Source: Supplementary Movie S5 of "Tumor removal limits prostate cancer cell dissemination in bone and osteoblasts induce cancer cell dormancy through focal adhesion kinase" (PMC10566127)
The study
The authors ask how cells of the bone environment affect human prostate cancer cells. They grow the cancer cells alone, with different mouse stromal cell lines, or with a drug against focal adhesion kinase (FAK), and follow growth and FAK.

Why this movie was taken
It belongs to a set following FAK in live C4-2B human prostate cancer cells that overexpress GFP-tagged mouse FAK (green). This one is most likely the control without stromal cells, in the medium used for OP-9 mouse mesenchymal cells; its legend also says DMSO. The file number fits Movie 5, but Movie 6 (same cells with unlabelled OP-9 cells) cannot be excluded. Single green fluorescence panel, apparently IncuCyte imaging. The printed clock runs from 0 to 3 days over 38 frames, so about 2 h per frame. No scale bar is visible in the frames supplied.

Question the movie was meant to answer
Where in the cells is the GFP-FAK signal, and do its distribution and the cells change over three days in this condition?

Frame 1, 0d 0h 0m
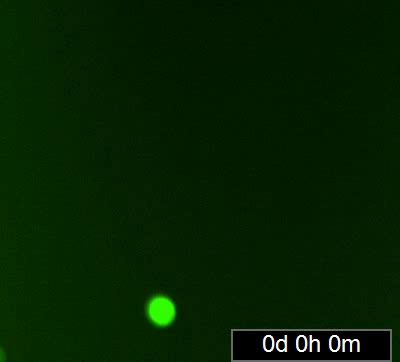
The system is a human prostate cancer cell of the bone-adapted C4-2B line, made to overexpress GFP-tagged mouse FAK. FAK is a cytoplasmic tyrosine kinase. In adherent cells generally, it is recruited when integrins bind matrix and cluster; it then autophosphorylates, binds Src, and drives adhesion turnover, spreading, migration and survival signalling. FAK therefore exchanges between a soluble cytoplasmic pool and adhesion sites at the cell's base and edge, and some is reported in nuclei. GFP reports where the protein is and roughly how much there is, not whether the kinase is active. The experiment asks how that distribution and the cell's behaviour develop over three days. Stromal cells are probably absent: in the study's co-culture recordings the background carries faint outlines that fit unlabelled cells, and here it is featureless.

At the start the cell has not visibly spread: it is nearly spherical and smooth-edged, with no lamella or protrusions, and a second cell is only just visible at the edge of the field. The cell was probably seeded recently and is weakly attached, although mitotic rounding or poor health would look similar. GFP-FAK appears to fill the whole cell, as expected of a mostly soluble pool with few mature adhesions, but the signal is saturated and the cell is thick, so membrane, cytoplasmic and nuclear pools cannot be separated yet.

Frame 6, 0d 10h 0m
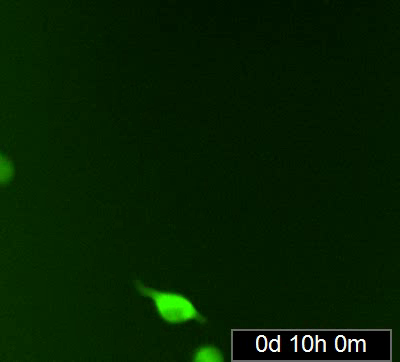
The cell has now attached and polarised: it stays round through 2 h, tapers to one point by 4 h, and becomes a bipolar spindle by 10 h, with a longer process on one side and a shorter one opposite. Such elongation needs grip on the substrate, so integrin adhesions at the tips probably hold while actin and microtubules extend the processes; FAK typically helps by turning over those adhesions. The body barely travels, so this is spreading more than migration. Spreading without division favours recent seeding over mitosis or poor health.

As the cell flattens, GFP-FAK shows a dimmer area within the body from 4 h, probably a nucleus holding less of it than the surrounding cytoplasm. The protein reaches into both processes, fainter there probably because they are thin; no separate adhesion spots are resolved. Two dimmer neighbours, in view from 2 h, remain round, so attachment is not synchronous.

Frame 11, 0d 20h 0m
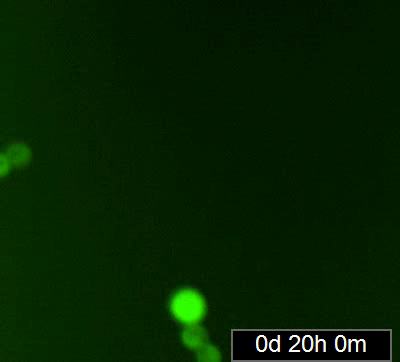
The bright cell keeps its bipolar grip until 18 h, its processes thinning and lengthening, then pulls both in and is a sphere by 20 h. Staying roughly in place while becoming uniformly bright, with no dim nuclear area, fits mitotic rounding: in dividing cells generally, adhesions are dismantled, cortical tension rises and nuclear envelope breakdown mixes the pools. Detachment or early death would look similar, and thickness plus saturation could hide a nucleus; two daughters would settle it.

Each round neighbour has become a touching pair of smaller, dimmer cells between 14 and 16 h, probably by division, although they lie at the field edge and a partner could have entered. These cells stay round to 20 h, so they divided without obvious spreading.

At 16 and 18 h, GFP-FAK also forms small bright spots within the spindle's body. Their central location suggests vesicles or aggregates, but adhesions beneath the body are possible. The tips show no enrichment.

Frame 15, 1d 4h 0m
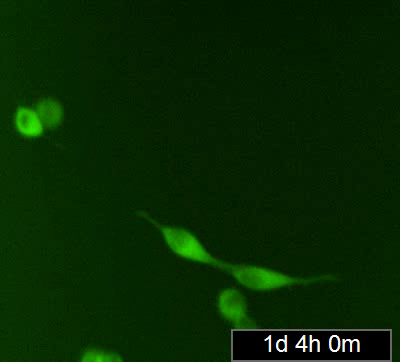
The bright cell has divided, which settles the earlier question: its rounding was mitotic. By 22 h two daughters lie where the sphere was. One already has a dim central area, so its nucleus has probably reformed and again holds less GFP-FAK than the cytoplasm; the other looks even at first and shows its dim area clearly only by 26 h. Both are dimmer than the mother, as expected when her pool is shared and the cells flatten; this need not mean FAK loss.

The daughters respread within about 2 h. One is then twice as long as wide, a shape the mother reached only by about 14 h, although she had begun to taper by 4 h. In other cell types, adhesions and retraction fibres kept through mitosis guide daughters back along the mother's footprint (PMC7614879), and that probably helps here. They move apart until 24 h, then hold their spacing, joined by a thin strand: an intercellular bridge or touching processes, so abscission cannot be timed. Their outer processes lengthen by 28 h, without resolved FAK enrichment at the tips.

The neighbouring pairs remain mostly rounded, with only slight, changing flattening. All cells shift together at 28 h, so that displacement reflects the field, not migration; it also brings the top of another cell group into view.

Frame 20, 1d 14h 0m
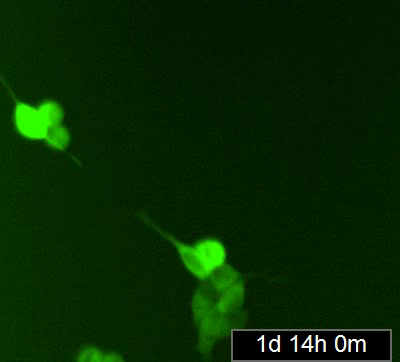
The cells are gathering into contact-based clusters. The daughter nearer the round neighbours touches one by 30 h and extends a long process with a swollen tip by 32 h. The process shortens and thickens by 34 h, and the cell is round by 36 h, probably because its tip adhesions let go. Mitotic entry is possible, but loss of grip would look the same.

By 38 h several flatter, dimmer cells crowd there, so neighbours that had stayed round can now spread; some may be new daughters. A very bright round cell sits against the other, still tapered daughter. It could be her progeny or the rounded sister moved over, and 2 h sampling cannot decide.

In the far pair, the dimmer cell becomes two smaller ones by 32 h, probably dividing while round. Its partner sends out a process and brightens to saturation, through thickening or more GFP-FAK, which does not show kinase activation. Where nuclei are discernible they remain dimmer than cytoplasm, and no focal-adhesion pattern resolves.

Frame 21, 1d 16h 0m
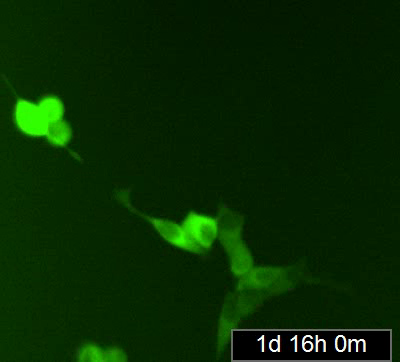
The crowded cluster is loosening into a branched chain as its cells spread and pull outward while staying in contact. The dim cells, packed together at 38 h, now elongate, and one or more carry a broad, faint sheet or a long thin process at the outer end. That probably reflects actin-driven protrusion gripping free substrate, with traction outpacing cell-cell cohesion.

The tapered daughter's process now ends in a small fan, and her body has advanced about one cell width in the same direction. The far trio barely shifts, so this is real movement, although neighbours may also push or pull her. The very bright cell beside her moves too and changes from round to angular, with a clear dim nucleus. It is respreading, either as a recently divided cell or after losing grip; no new division is evident.

GFP-FAK remains mainly cytoplasmic. The bright cell's dimming fits flattening, and the fan shows no resolved adhesion spots.

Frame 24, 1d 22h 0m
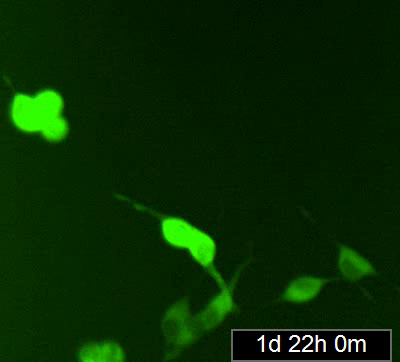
The chain has broken apart and its cells are scattering, so traction outward has overcome cell-cell adhesion. By 42 h two dim cells have crawled away across open substrate, moving at least a cell length in 2 h while the far trio barely shifts. They narrow into spindles and separate from each other by 46 h, with only thin processes near contact between them. The remaining dim cells change shape and move apart from the brighter pair, but a process bridges the gap again by 46 h, so contacts are reversible.

The bright pair aligns side by side behind a long taper at 42–44 h, then shortens and thickens by 46 h as the process becomes thin and beaded, probably through adhesion release and contraction. One cell loses its dim nuclear area; saturation or approaching mitosis could explain this. Small GFP-FAK spots beside the other end's nucleus at 42–44 h could be rear adhesions or vesicles. The trio also loses a process and brightens, which likewise does not establish FAK activation.

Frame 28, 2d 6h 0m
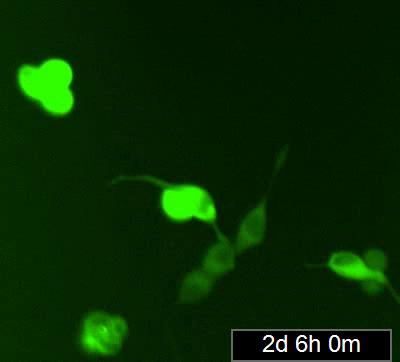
The system now divides and remodels its contacts more than it disperses. The farther dim spindle has probably rounded up by 50 h, and two smaller, dimmer round cells lie there by 52 h. That fits mitosis, although a cell entering from the field edge cannot be excluded. Both stay round at 54 h, flanking the other spindle, so scattered cells meet again. That spindle's long process has a swollen tip near the chain at 52 h and is shorter by 54 h, probably a failed or lost grip.

One chain cell elongates outward, yet the chain persists. The bright pair's process thickens, shortens and regrows with little net travel; the jump of all cells at 54 h is a field shift. Dim nuclei reappear in both cells at 48 h without division, so saturation better explains the earlier loss. One cell is round and uniform again at 54 h.

GFP-FAK remains largely cytoplasmic. Bright streaks in the now exposed lower cluster could be overlapping cell borders or adhesions. The trio stays compact.

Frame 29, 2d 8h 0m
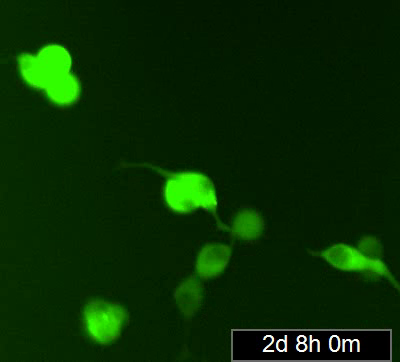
The chain's outermost cell has given up its spindle shape and become a sphere. Its long process has gone, it has stayed nearly in place, and GFP-FAK now fills it evenly with no dim nucleus. As with the first mother cell, this fits mitotic rounding, with adhesions dismantled and the nuclear envelope open, but simple loss of grip would look the same until daughters appear.

Meanwhile the two inner chain cells have moved away from the bright pair relative to the rest of the field, which has shifted together. The lowest sends a long, very faint process ahead of it, probably a gripping protrusion, and only thin strands now link the middle cell to the sphere and the pair. Traction is therefore stretching the chain without yet breaking it.

The bright pair keeps its process, and its rounder cell shows no division. The trio stays attached, though one member bulges out more. GFP-FAK streaks in the lower cluster are less distinct, possibly from focus.

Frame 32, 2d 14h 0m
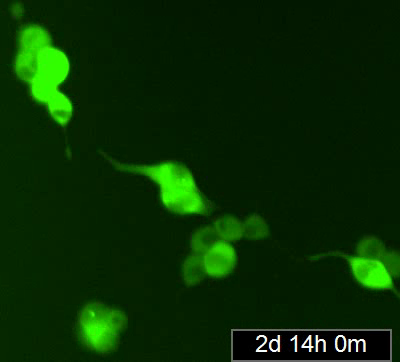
The chain is now growing by division. The sphere has become two smaller, dimmer round cells by 58 h, so its rounding was mitotic. The lowest chain cell follows: it withdraws its long process by 58 h, is an even sphere at 60 h, and is replaced by two small cells beside the middle cell by 62 h. Both pairs regain dim nuclei and remain mostly rounded in contact, so division re-clusters cells that traction had been stretching apart.

The far trio, compact until 58 h, opens abruptly by 60 h into at least four cells, some angular or spindle-shaped with dim nuclei. Division within the saturated mass is likely, but hidden or entering cells are possible. By 62 h they have partly rounded again, so this spreading was brief; one keeps a thin process with a swollen tip.

The bright pair's process lengthens, then thickens at its base as the pair elongates, probably with firmer grip. GFP-FAK remains mainly cytoplasmic; its small spots over the bodies could be vesicles or adhesions.

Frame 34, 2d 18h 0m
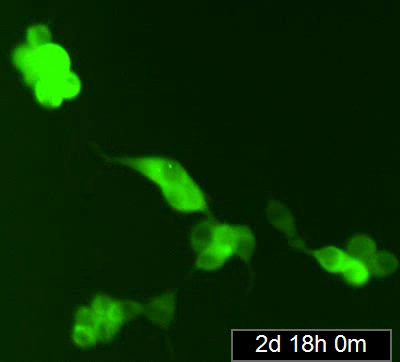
The population is both dividing and exchanging cells between clusters. The bright spindle beside two dim cells withdraws its processes and is an even sphere by 64 h; by 66 h two smaller touching cells occupy its place, one with a clear dim nucleus. This is mitosis followed by nuclear re-formation. The chain's brightest, middle cell has probably divided too: it was round at 62 h, it becomes irregular with a bright overlap zone at 64 h, and two bright bodies lie there by 66 h, one more than the departing cells leave unaccounted for. No sphere-to-pair step is caught, so an overlapping neighbour remains possible.

Two dim cells leave the central chain. One becomes angular at 64 h and by 66 h reaches the new daughters through a thin process. The other probably becomes the spindle seen below the chain at 64 h, then contacts a cell extending from the lower cluster. Their bodies cross open substrate, so this is migration, probably adhesion-dependent.

The bright pair gains a narrow contact with the chain and elongates, while the far group loses its process and re-compacts. GFP-FAK remains mainly cytoplasmic; spots near the pair's rear margin at 64 h could be adhesions or vesicles, but they do not persist there.

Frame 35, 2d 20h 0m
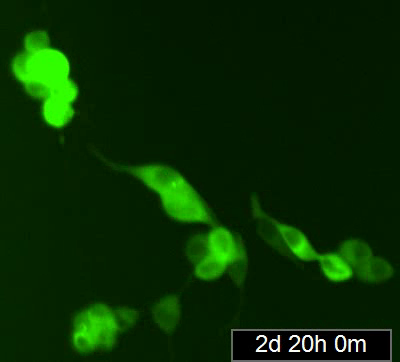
The bright spindle's daughters have left mitosis and returned to an adhesive state, pulling apart as they respread. One becomes a spindle and sends a process along the neighbouring dim cell, which now lies alongside it, while a narrow junction still joins her to her sister. Both show clear dim nuclei. Respreading within about 2 h, as after the first division, probably reuses surviving contacts; the junction could be an intercellular bridge or touching processes. In the central chain, the two bright bodies now each show a dim nucleus as well, which supports a division there.

Below the chain, the migrating dim cell loses contact with the lower cluster: it becomes oval, the cluster cell that had reached it draws back, and a gap opens. Only a faint strand links it toward the chain, so this attachment too was temporary. A dim chain cell meanwhile extends away, probably gripping free substrate.

In the far group, a saturated member shifts outward beyond the general field shift, with a faint fragment past it that could be a process tip. GFP-FAK spots by the bright pair's nucleus sit over the body, favouring vesicles or aggregates over edge adhesions.

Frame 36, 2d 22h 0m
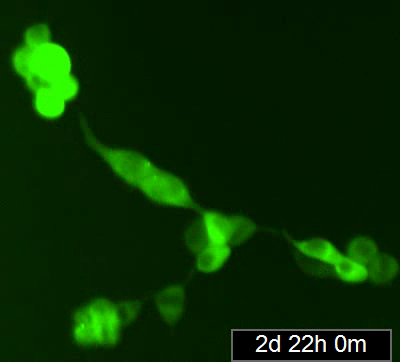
The clusters are being linked by gripping and pulling, with no new division evident. The bright pair has advanced about one cell width toward the far group beyond the small field shift, its leading process thicker at the base and ending close to that group. Its rear stays tethered to the chain by a strand, and the chain cell at that attachment has become angular, probably under tension.

The dim chain cell has lost its downward process and turned toward the bright spindle's daughters, reaching them through a very thin strand. The daughters have come back together, so their earlier separation was temporary; the dim cell beside them has moved along too.

Below, the migrating cell remains tethered to the chain, and a faint strand may again reach the lower cluster. The far group's displaced member has rounded and drawn in only partly: it still sits farther out than before its shift.

As the bright pair flattens, its GFP-FAK dims and two nuclei become discernible. Small spots persist near their boundary after the bodies moved, favouring vesicles or aggregates over fixed adhesions.

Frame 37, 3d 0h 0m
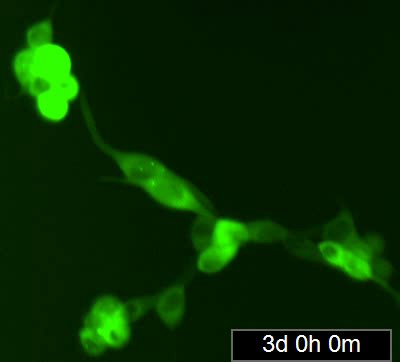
The cells end the third day spreading and joining their clusters into a near-continuous network, with one more probable division. Beside the bright spindle's daughters, where two round dim neighbours lay, one cell is now angular and two smaller round cells, about two thirds of the former diameter, lie next to it. That fits one neighbour dividing while the other spreads, although a hidden cell cannot be excluded.

The bright pair's leading process lengthens to the far group's edge while its bodies stay back, so this is protrusion more than migration. Its second cell sends out its own side process, and the two now overlap lengthwise. The dim chain cell elongates until it meets the dim cell beside the daughters; one daughter extends a long process the other way. Below, a thicker bridge confirms contact between the migrating cell and the lower cluster. The far group stays compact, though one member sends out a thin process. Dim nuclei now show within the lower cluster, favouring overlapping cells over adhesions as the source of its earlier streaks.

Over three days, the cells multiply and alternate between gripping and rounding, while GFP-FAK stays mainly cytoplasmic, with dimmer nuclei and small body spots. No focal-adhesion pattern resolves, and kinase activity remains unknown.

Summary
GFP-FAK shows where this adhesion kinase is while the cancer cells grip the substrate, pull, let go and divide. At 0 h the bright cell is an unspread sphere; it tapers by 4 h and is a bipolar spindle by 10 h, probably held by adhesions at its tips. It rounds at 20 h and becomes two daughters by 22 h, which respread within about 2 h. Later divisions repeat this loss of adhesion, with small daughters replacing even spheres at 58, 62 and 66 h, and further probable divisions in the chain by 66–68 h and among round neighbours by 72 h.

Between divisions the cells cluster by 38 h, scatter from 40 to 46 h as traction probably exceeds cell-cell cohesion, and meet again by 54 h. Some dim cells cross open substrate, while the far group stays mostly compact apart from a brief opening near 60 h. By 72 h, processes and bridges link most clusters into a near-continuous network. The cells have multiplied, although field shifts and cells entering from the edge prevent an exact count of growth.

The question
The movie answers this partly. GFP-FAK is mainly cytoplasmic and extends into the processes. Spread cells have dimmer nuclei (28, 54, 66 and 72 h), which disappear from view in mitotic spheres (20, 56 h) and return in daughters. No lasting shift to the nucleus, cell edge or resolved focal adhesions appears; small body spots are the main local feature. The cells change clearly, from isolated and round at 0 h to many, often spread and connected at 72 h. Saturation, thickness and resolution could hide adhesion or membrane pools, and brightness does not report FAK activity.

The featureless background fits a culture without stromal cells. In the sister recording that fits the OP-9 co-culture, cancer cells also spread and divide, with GFP-FAK again mainly cytoplasmic and nuclei dim. One field each cannot establish or exclude a stromal effect, and nothing here isolates an effect of DMSO.

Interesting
First, daughters differ in how fast they respread. Those of the first bright cell and of the later bright spindle elongate within about 2–4 h; the first mother needed about 12 h from her last round frame to reach a similar body shape. Yet the daughters of a dim spindle, seen by 52 h, stay round to about 70 h. Retraction fibres give daughters a memory of the mother's shape in other cells (PMC7614879), but here a spread mother is not enough. GFP-FAK level or lost contacts could matter; the difference is clear, the cause a guess. Imaging membrane and matrix at minute intervals in cells sorted by GFP level would test it.

Second, one round cell of the far group stays round and apparently undivided from 36 to 72 h while its diameter rises by more than half. Its signal rises about 1.4-fold or more from 36 to 40 h at nearly unchanged size, so thickness alone probably does not explain the brightening. It may accumulate GFP-FAK, though glow from its saturated neighbour could add; roundness also need not mean mitosis. Confidence is moderate. Confocal volume measurements with a second cytoplasmic marker would separate these.

Third, GFP-FAK spots are found near the bright pair's nuclei as the bodies move (68–72 h), favouring vesicles or aggregates over fixed adhesions; FAK signalling from endosomes is reported in renal cancer cells (PMC10167369). Confidence is moderate that they are not fixed adhesions, low on identity, since 2 h sampling cannot follow one spot. TIRF imaging with paxillin and endosome markers, and GFP alone as control, would test this.

